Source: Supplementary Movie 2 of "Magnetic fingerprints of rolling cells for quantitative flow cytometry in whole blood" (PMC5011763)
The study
The authors build a microfluidic chip that detects single cells, labelled with antibody-coated magnetic nanoparticles, using giant magnetoresistance (GMR) sensors instead of light. A permanent magnet under the chip pulls labelled objects onto its surface while laminar flow carries them along a 700 × 150 µm channel.

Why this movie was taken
It is part of the description of how objects travel on the chip before the sensor. Greyscale microscope view, single panel, no fluorescent marker. The chip surface carries thin nickel-iron stripes in a fishbone-like chevron pattern (tapered stripes at right, plus one long central stripe), magnetised by the magnet and designed to act on labelled objects. The bracket-like structures at left are probably the GMR sensing elements and their wiring. Objects appear as small dark spots. Whether they are cells or magnetic test beads, and the flow rate, are not stated. The setup camera records at 30 frames per second; playback speed is unsure. No clock or scale bar.

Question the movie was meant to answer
What paths do magnetic objects take over the patterned surface, and how similar are they from one object to the next?

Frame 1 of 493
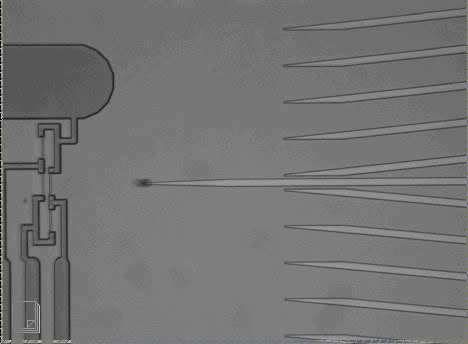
The system is a magnetic sorting lane for single cells. In this method, antibodies carry superparamagnetic nanoparticles onto a cell's surface antigens, so the cell's magnetic moment grows with the number of particles it binds. A magnet below pulls labelled objects onto the chip floor, where wall shear drags or rolls them along, while unlabelled blood cells should feel almost no pull. The magnetised nickel-iron stripes add local field gradients. An object whose attraction to a stripe outweighs the sideways part of the drag should follow it rather than the streamline. Because the stripes converge on the midline toward the probable sensors, flow presumably runs that way and the pattern should gather objects into one lane. The movie tests whether successive objects really share a path.

At this moment one dark object, or a small clump, sits at the sensor-facing tip of the central stripe, drawn out along its axis. That position fits an object leaving the guide, blurred by its motion, but also one held by the strong gradient at the tip; a single frame cannot separate these. The side stripes carry no obvious objects. A much smaller speck beside the sensor could be stuck material. Nothing here tells a cell from a bead.

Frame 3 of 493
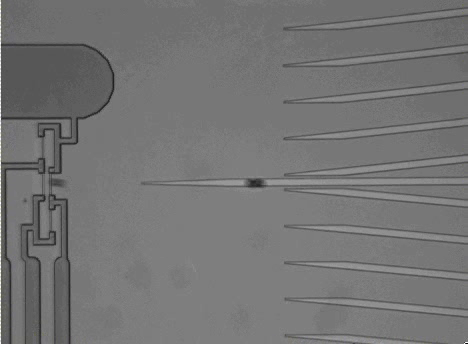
The tip of the central stripe is a passing point rather than a permanent trap, because the object seen there has gone and the tip is bare. A second dark object now sits within the width of the same stripe, near where the innermost side stripes end, while a fainter streak lies on the stripe's extended axis beside the probable sensor. Two objects lined up like this support a shared lane. It probably persists past the metal because laminar flow gives released objects little sideways push.

The streak may be the former tip object, carried on by flow. However, at that pace the second object should already have been visible on the stripe earlier, and it was not. The opening image also looks frozen, so time may be missing here; identities, direction and speed remain unproven. The streak's faintness could reflect motion blur, a smaller object, or one lifted out of focus.

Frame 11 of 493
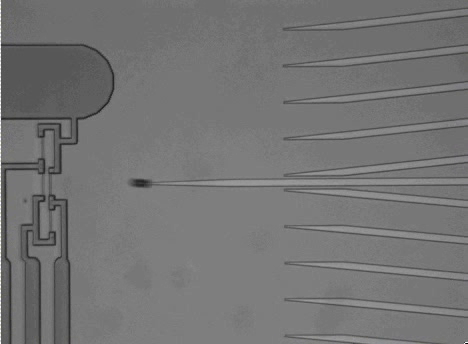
The object now travels the central stripe toward the probable sensor, which settles the direction left open before. Fluid drag presumably pushes it along the axis, while the magnetised metal's sideways pull keeps it centred: it stays within the stripe's width with no visible sideways drift, then arrives straddling and slightly beyond the tapered tip. That is nearly where the opening image showed an object, so two objects have now occupied the same exit point, although only this one's approach was seen.

Drag evidently outweighs any backward pull from the tip's field gradient, since the object shows no stall on reaching it. Its stop-and-go advance is probably repeated or dropped video frames rather than sticking, because the faint streak froze with it. That streak has since vanished near the sensor; whether it crossed, lifted or became too faint is unresolved. The travelling object is about a third longer than the opening one and clearly darker at the same place, so it may be a touching pair aligned with the stripe, as magnetised objects tend to form, or a larger single one.

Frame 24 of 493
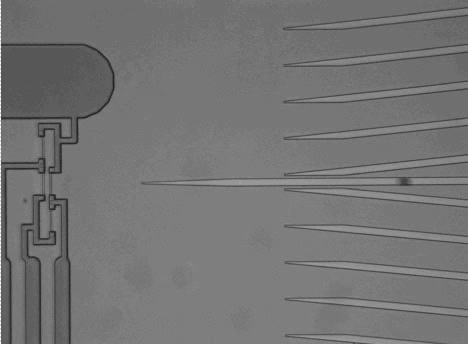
The pattern now delivers an object all the way across the probable sensor. After the tip it continues along nearly the same axis, passes between the contacts over the thin sensing strips, and emerges on the far side before leaving view. It shows no clear hold-up there, so drag presumably outweighs both adhesion and local magnetic pull. It also loses much of its darkness and extra length once past the metal. Blur, slight lift or a pair turning or coming apart could do that, and uneven video timing here cannot separate them. Lift would matter because the field of a small magnetic label weakens steeply with distance; for bacteria labelled with nanoparticles, signal amplitude is calculated to fall below sensor noise above about 10 µm (PMC4179045).

A second dark object then appears upstream, already within the central stripe, and advances the same way. Its gathering therefore happened before this view; the side stripes show no capture here. Beside and over the sensor, the followed object looks about as pale and short as the streak seen there earlier, so that streak was probably an ordinary object in transit. The thin lines ahead of it in one image are more likely a video ghost.

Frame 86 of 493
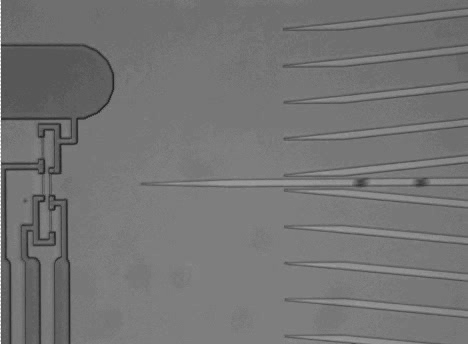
The guide makes the path repeatable, while speed changes where the metal ends. The second object keeps a nearly constant pace along the central stripe, as expected of something held at one height in the near-wall shear. Once past the tip it travels about 30% faster, still on the axis over bare chip, and then eases to roughly a tenth above its stripe pace as it crosses the sensor strips and leaves view. The stripe therefore probably slows objects by pressing them to the floor, and the tip may add a brief push; the tip shows no sign of holding the object back. It did not stick at the sensor.

The lane then stays empty for about as long as one transit before two similar dark objects appear in close succession, both centred within the stripe. This fits sideways focusing upstream with arrivals still set by chance, since the stripe does not meter spacing. The pair's gap of several object lengths argues against a touching chain; magnetic interaction between them remains possible. For counting, such pairs matter: neighbours too close together could give overlapping GMR pulses.

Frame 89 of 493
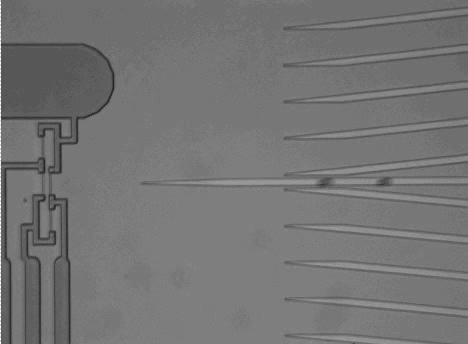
The two objects move as independent passengers at the same speed: both advance along the central stripe by nearly the same distance, and the gap between them stays the same within what can be measured. Near a wall, speed rises with height and also depends on object size, so matched speeds suggest similar size and height, probably because the magnet presses both against the floor. Any magnetic attraction or repulsion between them is too weak at this spacing to show over this short step.

The leader is entering the narrow part where the innermost side stripes close in on the central one, and neither neighbour draws it off the midline. Both objects hold still together and then jump together, which points to repeated video frames rather than sticking. Their matching slant is more likely a camera readout effect on moving objects than a shared cell shape, so it says nothing about cell versus bead.

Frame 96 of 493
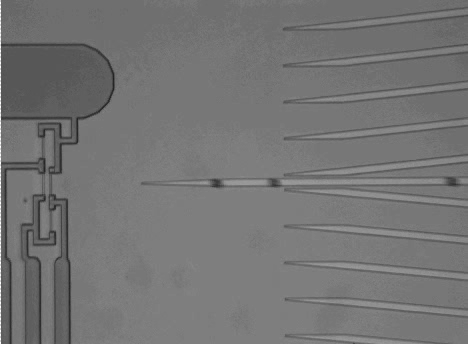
The pair now passes the most likely place for the lane to split, and neither object leaves it. Both move beyond the tips of the innermost side stripes, where competing field gradients could pull them sideways, yet both stay centred; the central stripe probably offers the stronger attraction, or the near-symmetrical neighbours cancel. Their spacing remains essentially unchanged over a distance nearly twice that spacing, which strengthens the case for similar height and size and leaves little room for mutual attraction at this range. The leader is starting onto the taper without slowing.

A third object enters on the same stripe, about three times farther behind than the pair's own gap, so the path repeats while arrivals stay uneven. The objects' slant reverses in both together despite unchanged travel, so a simple fixed readout skew, as I suggested earlier, is inadequate; mixed video fields are likelier than synchronised rotation.

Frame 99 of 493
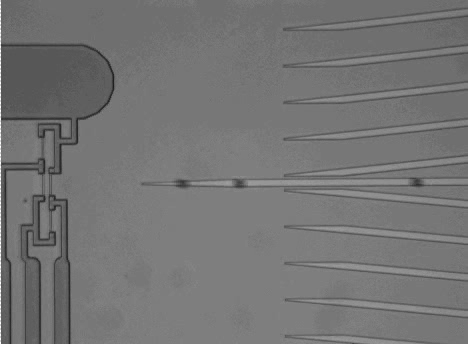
Three objects now travel as one train at a single speed, although each sits in a different magnetic setting: the leader is well onto the taper, the second on the full-width stripe past the side-stripe tips, and the third still upstream between the innermost side stripes. All advance by the same distance within measurement, so both gaps are preserved. Forward speed on the metal is therefore probably set by near-wall shear and floor contact, much the same all along the stripe; any axial pull from the taper is too small to show over this one short step.

The leader is now wider than the metal beneath it yet remains centred, so the narrowing stripe still guides it, or it simply has no sideways push to resist. Matching the third object to the pair extends the case for similar size and height. Such uniformity would suit calibrated beads, but a fairly uniform cell population held at the floor could do the same.

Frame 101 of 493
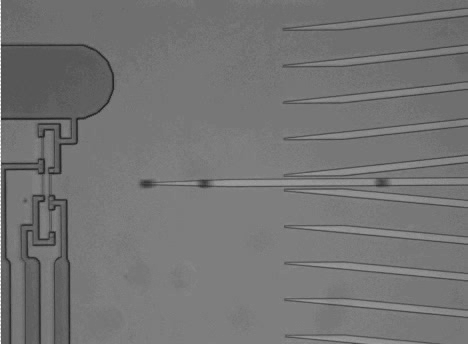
The leader has reached the guide's end, and the tip's magnetic field gradient neither hurries nor delays it measurably. An object nearing a magnetised tip should be pulled forward, and one just past it pulled back, so either effect would change its gap to the second object. That gap is unchanged, and the third object, still between the innermost side stripes, has advanced by the same distance. Wall-shear drag therefore probably dominates axial motion all along the metal. The backward pull can only be tested once the leader is clear of the tip, since it still straddles it.

The leader sits almost where the opening object did, centred on the same axis, so the exit point is again repeated to within about an object's width. The second object has now moved onto the taper without drifting sideways. For a labelled cell, this consistency should help fix where it crosses the sensor, although its height remains unmeasured here.

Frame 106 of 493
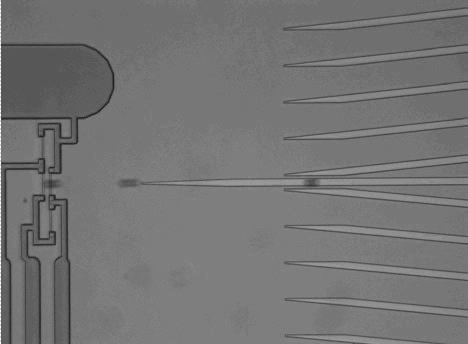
The objects speed up as they leave the metal, and neighbours still on it now provide a clock. The third object, on the stripe near the side-stripe tips, keeps a steady pace, which argues against a change in overall flow or video timing. Against that reference, the leader travels roughly a third farther, widening its gap to the second by about the same fraction. The second also quickens as it clears the tip, though less. This repeats what an earlier single object did, and explains why the train looked uniform while all three were over metal.

The gain is not even: the leader covers nearly half again the stripe pace just past the tip, then slows to about a quarter above it as it reaches the sensing strips. A brief push at the tip could do this, or a lift into faster flow followed by the magnet drawing the object down again; loss of floor friction alone would not explain the slowing. The second object looks longest and palest just beyond the tip, where travel is fastest, while the leader over the strips is more compact, which fits motion blur. The leader stays on the midline, so the path repeats.

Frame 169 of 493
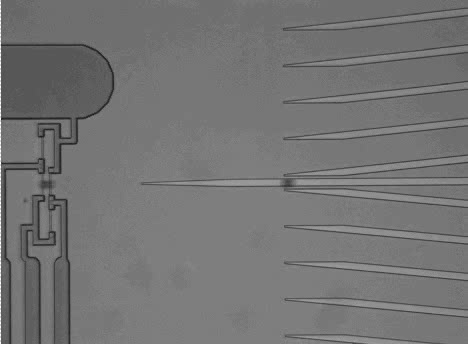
Path and pace now separate: the lane keeps delivering objects along one axis, but they no longer all travel at one speed. Four more arrive after the third, all already within the central stripe, and none strays to a side stripe. The latest to reach the sensor lies over its thin strips, still on the midline, while its follower passes the innermost side-stripe tips.

The clearest difference is between the first two newcomers. While both were over metal, the rear one gained on the front one, closing about a fifth of their gap, so uneven video timing cannot explain it. That weakens my earlier case for uniform size and height. The faster object may be larger, ride slightly higher in the shear, or feel a weaker pull, as a cell with fewer bound nanoparticles would; mutual attraction or local slowing of the front one is possible. In the most recent pair, the gap instead widens as the leader leaves the stripe, supporting faster travel beyond the metal. Speed differences would alter GMR pulse duration even along identical paths.

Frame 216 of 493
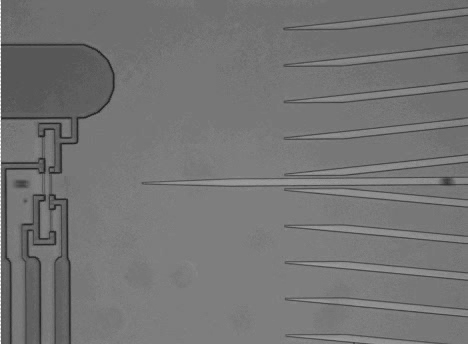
The lane now delivers single objects one after another, and two of them nearly repeat each other in both path and pace. Timed from the innermost side-stripe tips, each passes the sensor and reaches almost the same place beyond it in about the same number of frames, on nearly the same midline. Over the metal the later one is only about a tenth slower, so speed differences are modest or confined to some objects; similar height and magnetic pull would explain the match.

The later object moves nearly half again faster, on average, from the tip to beyond the sensor than on the stripe. Most of the gain comes in a burst just past the tip, and near the sensor it is only about a quarter faster than on metal. This strengthens the case that the stripe slows objects and that the tip releases them briefly into faster travel, although no neighbour on the metal checks the clock for most of this run. Lift into faster flow, reduced floor friction or a push at the tip remain likely causes.

None of the objects seen crossing is retained. As each of the last two leaves the sensor region, the next is already centred upstream, giving nearly equal gaps, probably by chance. Such spacing should keep GMR pulses separate.

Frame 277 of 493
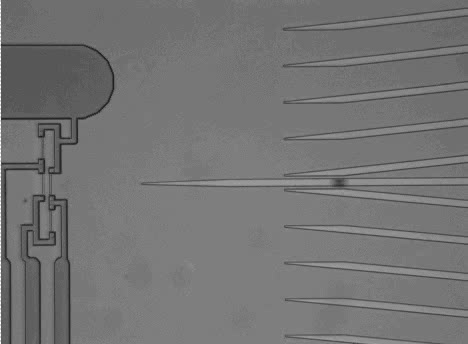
The lane delivers one more object cleanly, then waits: the path stays fixed while arrival remains a matter of chance. The single object follows the central stripe past the innermost side-stripe tips, down the taper and across the probable sensor, reaching almost the same place beyond it as its predecessor, within about a tenth of an object's width sideways. It then leaves, and the metal and sensor strips are left bare, so nothing that crossed was retained. The next object is now centred between the innermost side stripes, after a gap roughly 1.7 times the previous one, confirming that the earlier near-equal spacing was coincidental.

This object repeats the release pattern in a milder form: it runs over 40% faster than its stripe pace just past the tip, then eases to about a fifth faster near the sensor. Its predecessor's burst was stronger, so the effect may vary with each object's magnetic load, size or height, though uneven image timing could account for some of the difference.

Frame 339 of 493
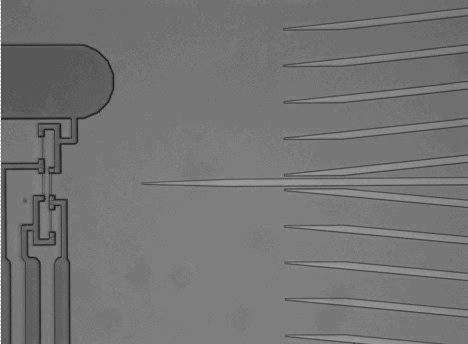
The lane clears and stays empty, so supply from upstream, not the guide, now limits delivery. The last object follows the stripe, passes the sensor and reaches the edge of the view still on the midline, so its path holds well past the metal, as laminar flow would allow. It quickens by about a fifth just past the tip and is back near its stripe pace by the sensor, a milder release than its predecessors showed.

No object follows for longer than one full transit. Chance arrivals could explain this, but so could a depleted sample or stopped flow, and an empty lane cannot separate them. The stripe, its tip and the sensor strips are bare, so nothing visible was retained; the speck beside the sensor has not moved and is probably stuck.

The bare floor also shows no crowd of red cells. In the same paper's whole-blood recording, a drifting haze of cells half hides the stripes. This run therefore probably used a sparse suspension in clear buffer, leaving guidance among crowded blood cells untested here.

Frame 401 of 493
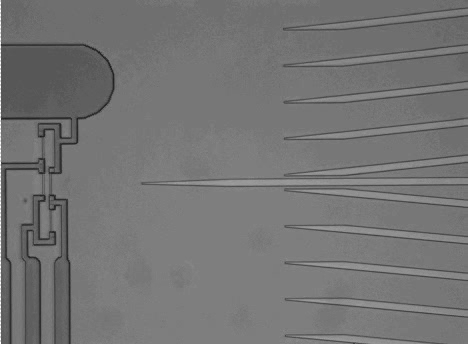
Delivery resumes, so the empty lane reflected irregular supply, not a depleted sample or stopped flow. Three objects follow the usual stripe, but at different speeds: over the stripe and taper, a close pair travels about a third farther than the leader in the same frames, cutting the leader's head start by about two fifths before it clears the tip. Shared frames rule out uneven video timing. The leader itself slows slightly along the way.

The slow leader then shows the strongest release. Once past the tip it nearly doubles its pace, slows again by the sensor, crosses the strips and leaves; each of the pair quickens by only about a quarter. This suggests that the stripe slows objects unequally, probably through stronger pull and more floor friction where magnetic load is greater; the leader's dark, compact look over metal fits slower motion or closer contact.

The pair's gap widens by about a third when its front member leaves the metal first, then mostly closes once both are free, so release alone would separate their GMR pulses little. Off the metal the three run on slightly different tracks, up to about a quarter of an object's width apart, whereas on the stripe they were indistinguishable sideways. All three leave, and the lane is bare again.

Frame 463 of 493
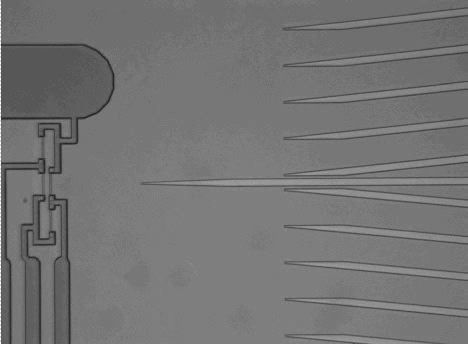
The lane stays empty throughout this interval: no object enters the central stripe, crosses the probable sensor or drifts over the bare chip beside them. Supply has paused again, and by now for nearly twice as long as in the earlier gap. Because that gap ended with a close group of three, this one probably also reflects uneven arrival, although nothing here rules out a sample now running out or flow that has stopped.

The empty floor does tell us something about retention. No slow straggler follows the last three objects, and the metal, tip and sensing strips remain clear, so neither the stripe's magnetic pull nor adhesion held any visible object back. The speck beside the sensor still has not moved, as expected of stuck material. For a GMR count, such a pause should give a quiet baseline, with no lingering object to produce a false or prolonged pulse.

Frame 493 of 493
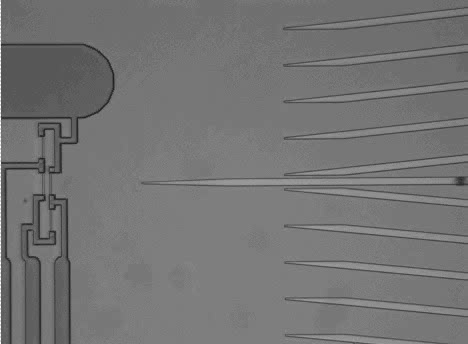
Delivery restarts at the very end, so the long pause was again uneven supply rather than an exhausted sample or halted flow. The lane stays empty for nearly the whole interval, then one dark object enters, already centred within the central stripe and about as wide as it. Its pace and sensor crossing go unrecorded, but this position is where earlier arrivals also first appeared, which again places the sideways gathering upstream of this view.

Taken together, the movie answers its question well for the path. All fifteen objects followed from metal to sensor share one axis: over the stripe they differ sideways by only a few hundredths of an object's width, and past the tip by up to about a quarter of it. The stripe's magnetic pull probably fixes sideways position while wall-shear drag drives travel. Speed and spacing vary more than path does, so GMR pulses could differ in duration and timing even along a shared lane. Height over the sensor remains unknown. The images do not identify the objects, although the movie's title speaks of cell focusing, so labelled cells are likely.

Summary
The chip turns magnetic attraction into a travel lane. A magnet holds labelled objects near the floor, wall-shear drag carries them toward the probable sensor, and the magnetised central stripe probably keeps them centred. By frame 24 (about 0.8 s if 30 frames per second holds; playback speed is unsure, and the file carries only about 12 new images per second), one object had followed the stripe, left its tip and crossed the sensing strips. A second did the same by frame 49, about 30% faster once past the tip. A close pair entered by frame 86 (2.9 s). A third object followed, and all three kept their spacing over the metal until frame 101 (3.4 s). By frame 106 (3.5 s) the leader had sped up beyond the tip. More objects followed to frame 277 (9.2 s), some at different speeds. The lane then emptied by frame 339 (11.3 s), carried a group of three by frame 401 (13.4 s), emptied again for longer, and received one last object at frame 493 (16.4 s). No travelling object was visibly retained, and none was seen off the lane. The objects were already gathered on entry, so their sideways capture probably happened upstream. Arrival gaps vary about as much as random arrivals would.

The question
The movie answers it well for the path. All fifteen objects followed from metal to sensor take one axis. Over the stripe their sideways positions agree to about 3% of an object's width. Past the tip the spread grows, but stays within about a quarter of that width. Frames 86, 101, 277 and 493 show different objects centred in the stripe; frames 1 and 101 show nearly the same exit point. Speed and spacing vary more (frames 106, 169 and 401). Three things stay open: how objects reach the stripe, how high they ride, and whether the pattern causes the alignment, because no unpatterned or magnet-free control is shown. The images do not identify the objects, though the movie's title calls this cell focusing.

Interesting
1. Objects on the same stripe can differ in speed by a third or more (frames 339–401), while most keep within about a tenth of each other. For labelled cells, this could reflect size, height or nanoparticle load. Load scales with antigen number, and in another stripe-based device it sets how fast cells move sideways (PMC12844116). The difference is fairly certain, the cause is not. Tracking size-matched cells with graded label, alongside beads of known moment, would test it.

2. Leaving the metal triggers a burst, not a lasting change. Just past the tip objects travel on average about 45% faster than on the stripe, then slow until, at the sensor, most are only about a tenth faster; the slowest object nearly doubles its pace. The effect is fairly certain, because it recurs in nearly every object, neighbours on metal give the clock at frame 106, and motion blur peaks in the same place. A push at the tip, or lift followed by being drawn down again, could cause it. Another magnetic cytometer inferred from its signals that some cells roll on the sensor while others pass a few micrometres above it (PMC4179045). Height-resolved, high-speed imaging with weaker and stronger magnets would separate these.

3. The lane loosens once the metal ends: each object keeps its own track over the bare chip, and the tracks differ more than on the stripe. The measured spread is small but steady within an object, so I am moderately sure of it. Uneven release at the tip or a small asymmetry in each object could explain it. Varying the gap between tip and sensor while recording GMR pulses would show whether it matters.

